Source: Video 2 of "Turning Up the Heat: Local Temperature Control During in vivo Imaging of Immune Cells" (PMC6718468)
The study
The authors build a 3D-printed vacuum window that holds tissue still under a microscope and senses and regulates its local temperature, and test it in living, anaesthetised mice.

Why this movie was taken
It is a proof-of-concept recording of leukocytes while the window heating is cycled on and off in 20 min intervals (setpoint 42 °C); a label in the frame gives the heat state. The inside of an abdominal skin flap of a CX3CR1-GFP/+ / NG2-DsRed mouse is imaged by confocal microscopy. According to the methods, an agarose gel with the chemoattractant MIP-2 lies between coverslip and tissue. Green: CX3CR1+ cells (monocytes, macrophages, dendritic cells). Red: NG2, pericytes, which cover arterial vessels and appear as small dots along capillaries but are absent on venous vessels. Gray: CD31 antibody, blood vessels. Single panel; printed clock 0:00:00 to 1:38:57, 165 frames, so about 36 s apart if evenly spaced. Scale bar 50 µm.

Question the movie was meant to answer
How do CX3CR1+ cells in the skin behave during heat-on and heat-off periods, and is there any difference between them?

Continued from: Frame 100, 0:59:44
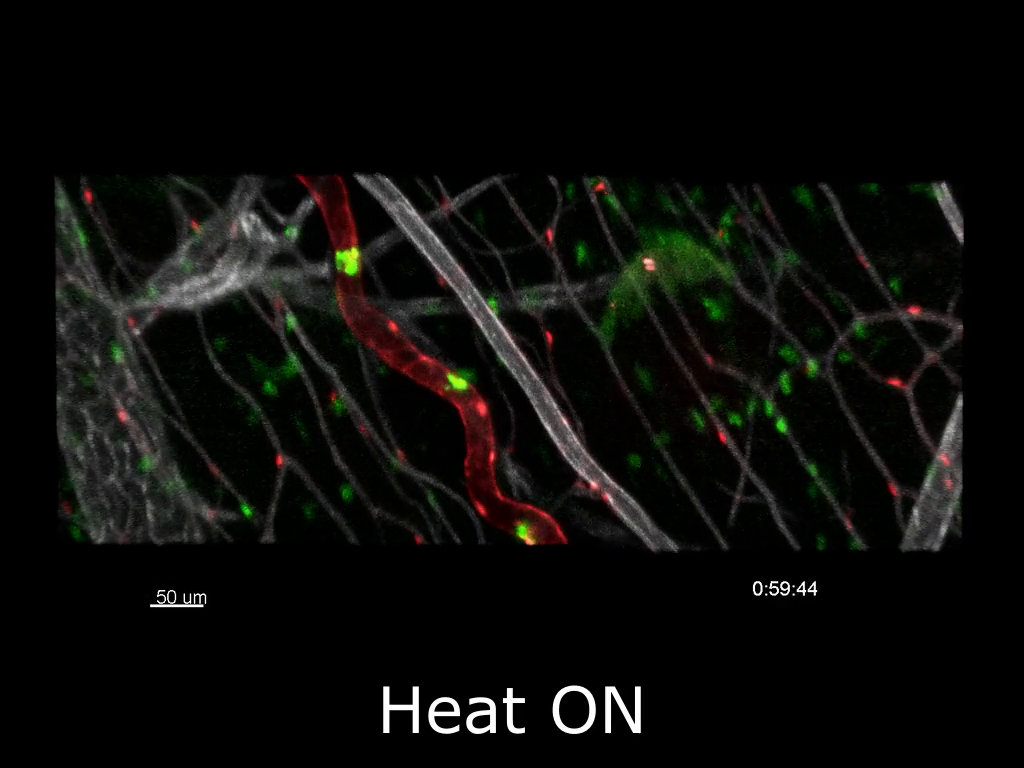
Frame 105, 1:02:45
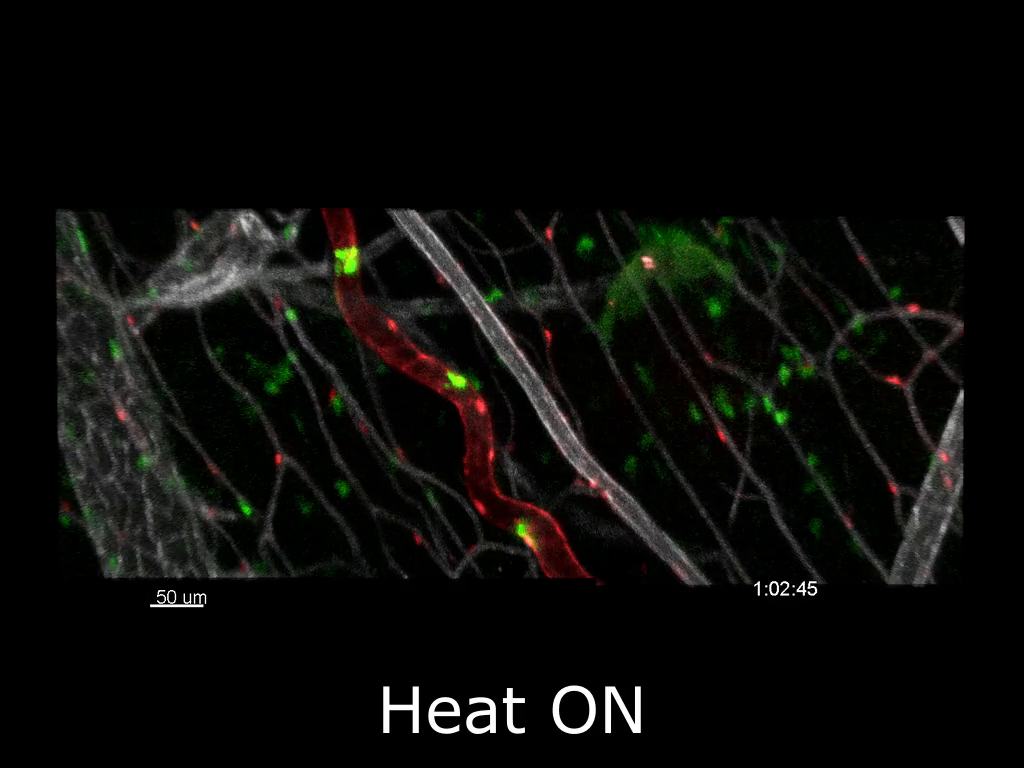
The interstitial CX3CR1+ cells are stepping up again within three minutes of reheating. Compared over equal spans of about two and a half minutes, the mean displacement rises from about 2.7 µm late in the cool-down to 3.5 µm, and long steps become about twice as common, close to the unheated starting level. In the capillary field next to the straight venule, one cell leaves its capillary and glides steadily about 12 µm toward a neighbour that barely moves. Another elongates as it advances roughly 9 µm off the venule's edge, onto the cross-running vessel. This repeat of the first warming's response favours reversible acceleration of actin and myosin dynamics, although with so few cells in so short a time the rise is only suggestive.

At the capillary branch, the loose string draws closer together while other cells there mainly reshape, again suggesting repeated local encounters rather than shared attraction.

The large branched cell keeps its site. The arteriole's macrophage-like cells stay anchored and its width is not clearly changed. The imaged area slides some 30 µm over the tissue, slowing with time, probably from renewed thermal expansion, so cells newly in view are not recruits.

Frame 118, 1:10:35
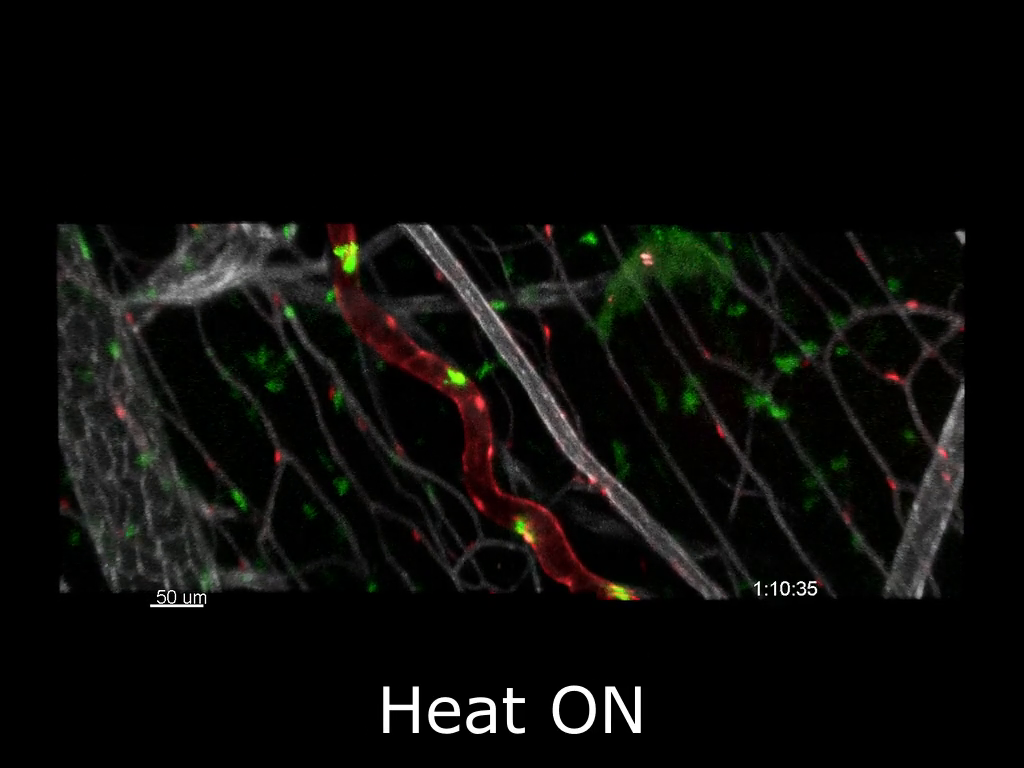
The second warming's burst is strong but short: the CX3CR1+ cells crawl briskly for the first several minutes, then begin to settle while the heat is still on. Around three to seven minutes after reheating, about a fifth of three-minute steps exceed 9 µm; by ten minutes only about a tenth do. Beside the straight venule, one cell covers roughly 20 µm toward a slower neighbour within about three minutes early in this spell, near 6-7 µm/min. They then stay in contact, mainly reshaping and elongating. One capillary over, another cell crosses the vessel in projection and joins its neighbour, while the string at the capillary branch condenses. The burst supports thermal acceleration of the actin machinery, but the first heating kept cells moving to its end, so this early fading differs from it. Pausing after contact could explain part of it; so could failing cells or tissue. Merged GFP does not mean fusion.

A dim neighbour of the mid-arteriole macrophage separates and moves some 15-20 µm toward the straight venule, so mobile cells also visit the arteriole wall; a drawn-out process is less likely. The anchored macrophages hold position, the large branched cell keeps its site while remodelling, and the arteriole has not clearly widened. The bright cell at the arteriole's lower end enters through the shifting field, not recruitment.

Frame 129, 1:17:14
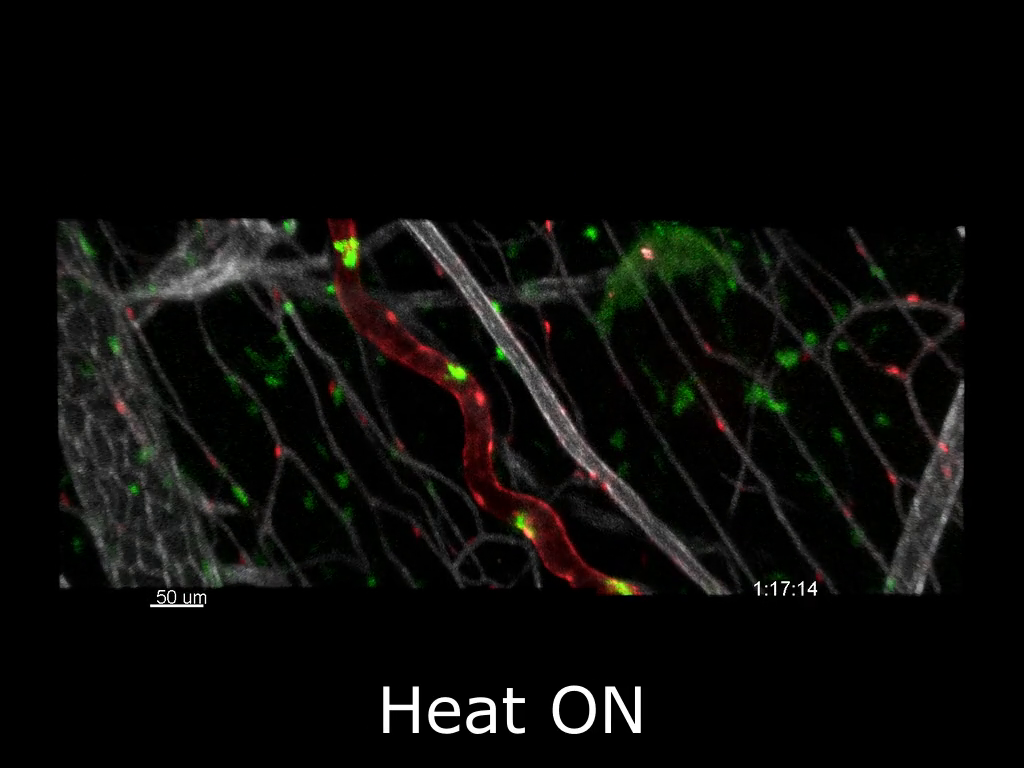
Most CX3CR1+ cells have slowed although the heat is still on. The typical cell shifts only about 2 µm in over six minutes, and over equal three-minute spans the mean displacement is now below that of the unheated start. Warmth alone therefore no longer sustains crawling; cumulative heat stress, light damage, anaesthesia or failing perfusion are possible reasons, and cells pausing in contact could add to it.

A minority still move, and one crosses from the arteriole to the straight venule. The cell that left the mid-arteriole macrophage stretches out, its front reaches the venule's edge within about three minutes, and its rear then draws in, leaving a compact cell there. That fits actin-driven protrusion followed by myosin-driven rear retraction. It covers about 15-20 µm at roughly 3-4 µm/min, then pauses. The complete transfer confirms a separate mobile cell rather than a macrophage process. Its interstitial approach suggests it stops outside the venule wall, perhaps for adhesion or local sampling; entry into the vessel is not shown. Near the far capillary loop, another cell travels more than 25 µm.

A second cell, where the cross-running vessel meets the venule, also becomes compact at the wall. On the venule's other side, the elongated pair separates into two patches, and the lower one dims, so that contact again looks transient. The string at the capillary branch loosens slightly. The large branched cell remodels in place, while the arteriole's macrophages stay anchored and its width is not clearly changed.

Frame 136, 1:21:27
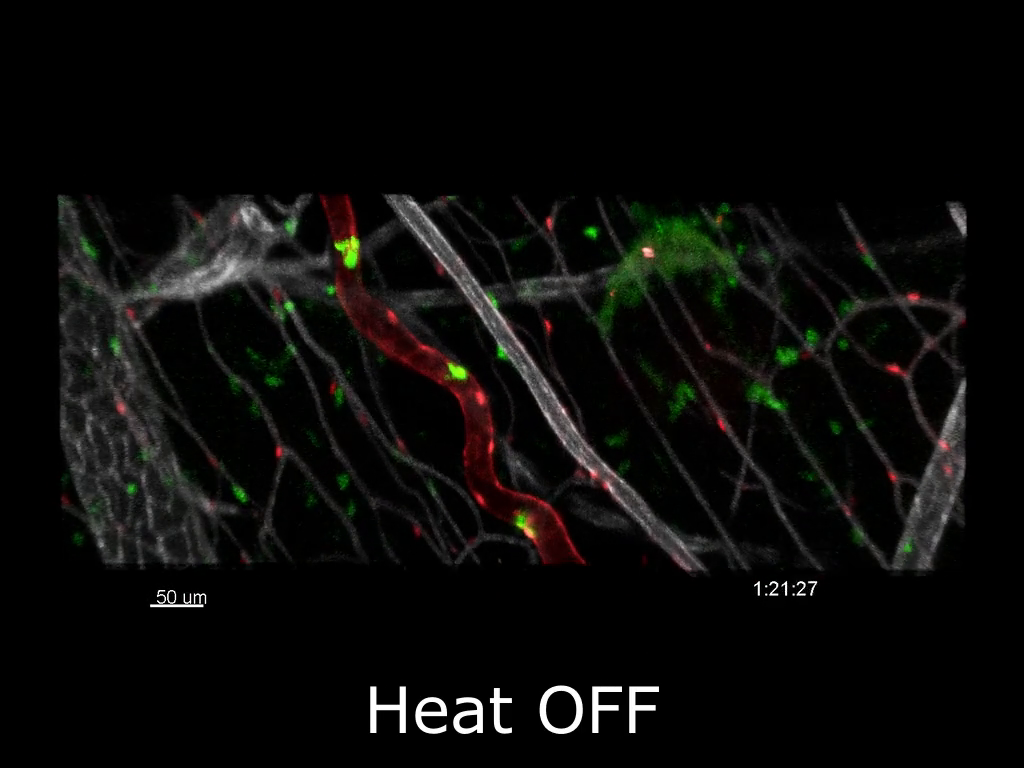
The myeloid cells go into the second cool-down already slow, with most of them holding position. Heating stops only partway through the interval, and cells move as little in the last warmed minutes as just after heat-off, so this quiet spell began under heat and is not cold-induced. The cell that crossed from the arteriole remains on the straight venule's edge, which fits adhesion or local sampling, with no sign of entry. Its neighbour at the cross-running vessel also stays put and dims slightly. The cells of the capillary-branch string mainly reshape.

One likely mover near the far capillary loop shifts about 15-20 µm along its capillary, roughly 4 µm/min, so motility has not stopped.

After heat-off, the imaged area slides some 25 µm over the tissue, as in the first cool-down, probably through thermal contraction. This carries the macrophage at the arteriole's lower end out of view, and a cell appearing on the far venule may reflect changed depth. The remaining arteriole macrophages stay anchored, and its width is unchanged.

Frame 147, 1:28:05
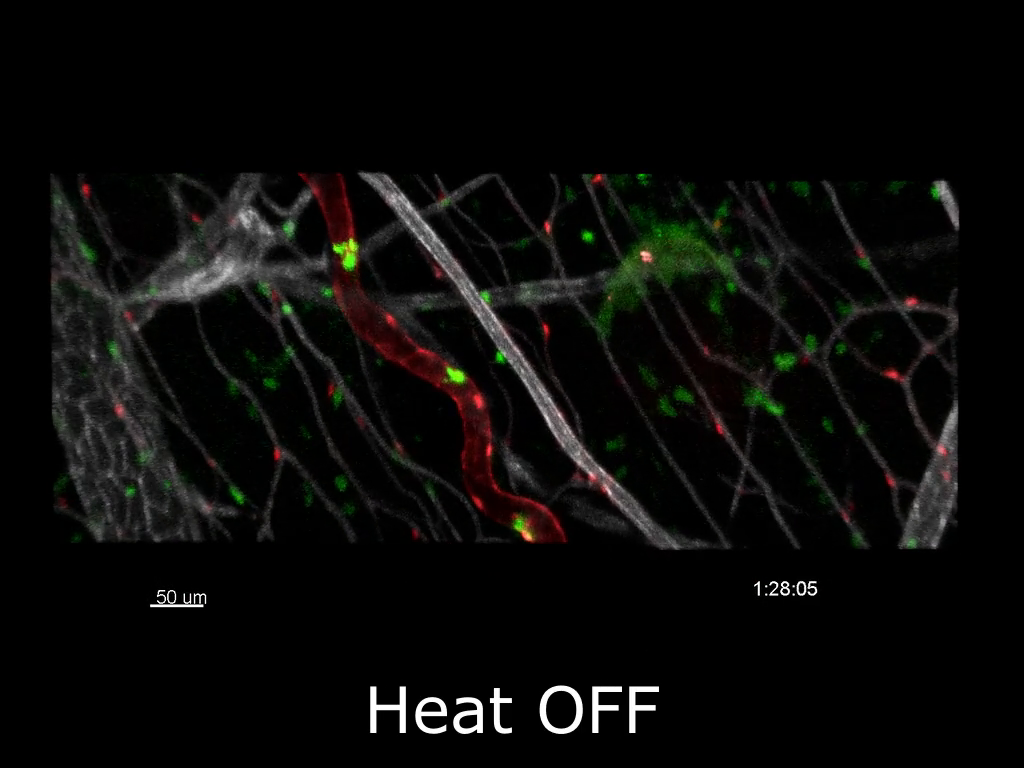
The CX3CR1+ cells are now mostly stalled several minutes into the second cool-down, continuing a slowing that began under heat. In the capillary field beside the straight venule, an irregular patch resolves into separate compact cells whose centres shift only about 5-10 µm in over six minutes. The two cells below it barely move, and the typical cell in the field ends within about 2 µm of where it started. Movement over equal spans is only about half that of the first cool-down and about a third of the unheated start. Cooling probably deepens the slowing as actin turnover and myosin activity fall, but because it started in the warm and passes the unheated level, a gradual loss of motility from heat stress, light exposure, anaesthesia or poor perfusion is at least as likely.

The cell that crossed from the arteriole still sits rounded on the venule's edge, as does its neighbour at the cross-running vessel, so adhesion or local sampling fits better than transit into the vessel.

The arteriole's macrophages stay anchored and its width is unchanged. The imaged area slides about 15 µm, slowing with time, probably as the tissue contracts, so cells newly visible at its border are not recruits.

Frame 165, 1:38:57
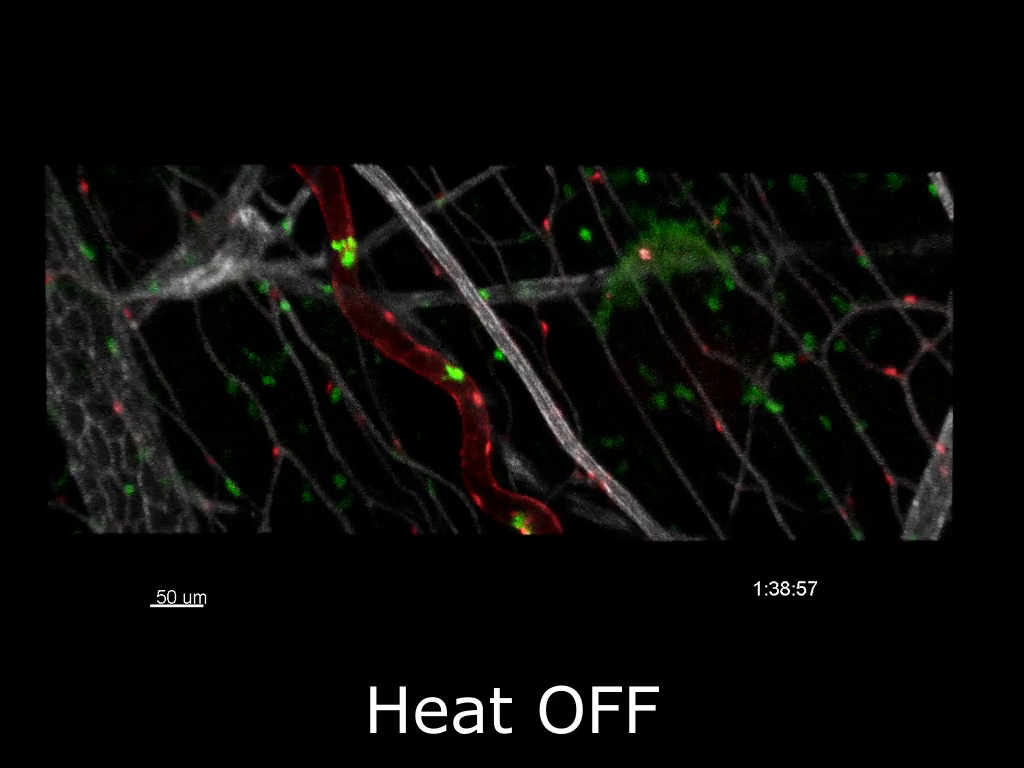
The CX3CR1+ cells have almost stopped. Over nearly eleven minutes, nearly all those I can follow stay within about 5 µm of their sites, under 0.5 µm/min net, including the capillary-branch string and the cells on the straight venule's edge. Remodelling has also dwindled: the lobed arteriole macrophages and the faint branched GFP patch between capillaries keep nearly the same outlines, with only some dimming. The imaged area drifts only a few micrometres, so tissue temperature has probably settled.

Cooling likely contributes by slowing actin turnover and myosin activity, but this arrest is far deeper than the unheated baseline or first cool-down, when cells still crawled and reshaped, and it completes a decline that began during the second heating. Temperature alone cannot explain it. GFP, CD31 and NG2 signals have all faded by roughly a quarter to two-fifths since the early minutes, which fits bleaching and marks a sizeable cumulative light dose, so light damage is a real candidate alongside reduced perfusion, prolonged anaesthesia and heat stress. Blood flow is not visible here, and only another warming could test recovery. Across the movie, movement was brisker in the first heating and briefly in the second, without clear directed recruitment.

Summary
CX3CR1+ myeloid cells survey mouse skin along a CD31+ vessel network, whose arteriole is wrapped by NG2+ mural cells. Before heating (0:00:00 to about 0:20), some interstitial cells already crawled, up to about 40 µm in 12 minutes, while others stayed put. During the first heating (to about 0:42), more cells made long runs, reaching about 55 µm in six and a half minutes around 0:33:47, and this lasted to its end. After heat-off, movement fell to below the unheated start by 0:59:44. Reheating brought a brisk but short burst, including a run of about 20 µm in three minutes by about 1:06, and a cell crossed from arteriole to venule edge by 1:17:14. Yet by then most cells had slowed below the unheated level with the heat still on. In the second cool-down they stalled by 1:28:05 and almost stopped by 1:38:57. Faster actin turnover and myosin activity probably underlie the warm bursts; a progressive loss of motility runs beneath them. Directions varied, many contacts were transient, and no clear recruitment appeared. The bright cells on the arteriole, probably perivascular macrophages, remained anchored throughout, and the arteriole did not widen. The tissue shifted with each heat switch, probably through thermal expansion and contraction.

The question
The movie answers partly. Interstitial CX3CR1+ cells crawl in both states and make longer, faster runs when heated, but the gain is modest and shrinks with time; arteriole-associated cells only reshape. Over equal three-minute spans, mean net speed is about 1.5 µm/min before heating, 1.9 in the first heating, 1.2 in the first cool-down, 1.5 in the first ten minutes or so of the second heating, 0.9 in its remainder and 0.4 in the last cool-down. Steps longer than 9 µm make up about 15, 24, 7, 17, 7 and 1%. The best evidence for heat is the rise to 0:33:47, the fall by 0:59:44 and the renewed burst just after. The evidence against heat alone is the slowing between 1:10 and 1:19 under heat, and the final arrest. In neutrophil-like HL-60 cells, speed rises from 30 to 42 °C (PMC9054779), so warming itself is not expected to halt leukocytes quickly. One field, changing depth, merging cells and a declining baseline leave the true size of the heat effect open.

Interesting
1. Motility runs down across the movie, and the decline starts before the second heat-off. I am confident of the rundown, unsure of its cause. All three signals fade by about a quarter to two-fifths, so light dose is a candidate, with heat stress at a 42 °C setpoint, anaesthesia and falling perfusion. In the companion neutrophil movie, a rough count shows long displacements still occurring after four heat cycles and three hours, so cycling need not arrest leukocytes, though the cell type and labels differ. A third warming, an unheated control of equal length, lower light and a flow tracer would separate these.

2. Lobed CX3CR1+ cells hold the same arteriole sites through both heat cycles, while interstitial cells move. This suggests an adhesive perivascular niche; confidence is high for anchoring, moderate for macrophage identity. CD206 or LYVE1 staining, with integrin blockade, could test it.

3. CX3CR1+ cells repeatedly gather, loosen and regroup at one capillary branch (0:41:38, 0:49:28, 1:10:35), and some remain at 1:38:57. The branch could offer adhesion or local chemokine cues, or simply be where tracks cross. Confidence is low to moderate, as identities may exchange. Three-dimensional tracking, comparing dwell times across many branches with randomised positions, would test this.

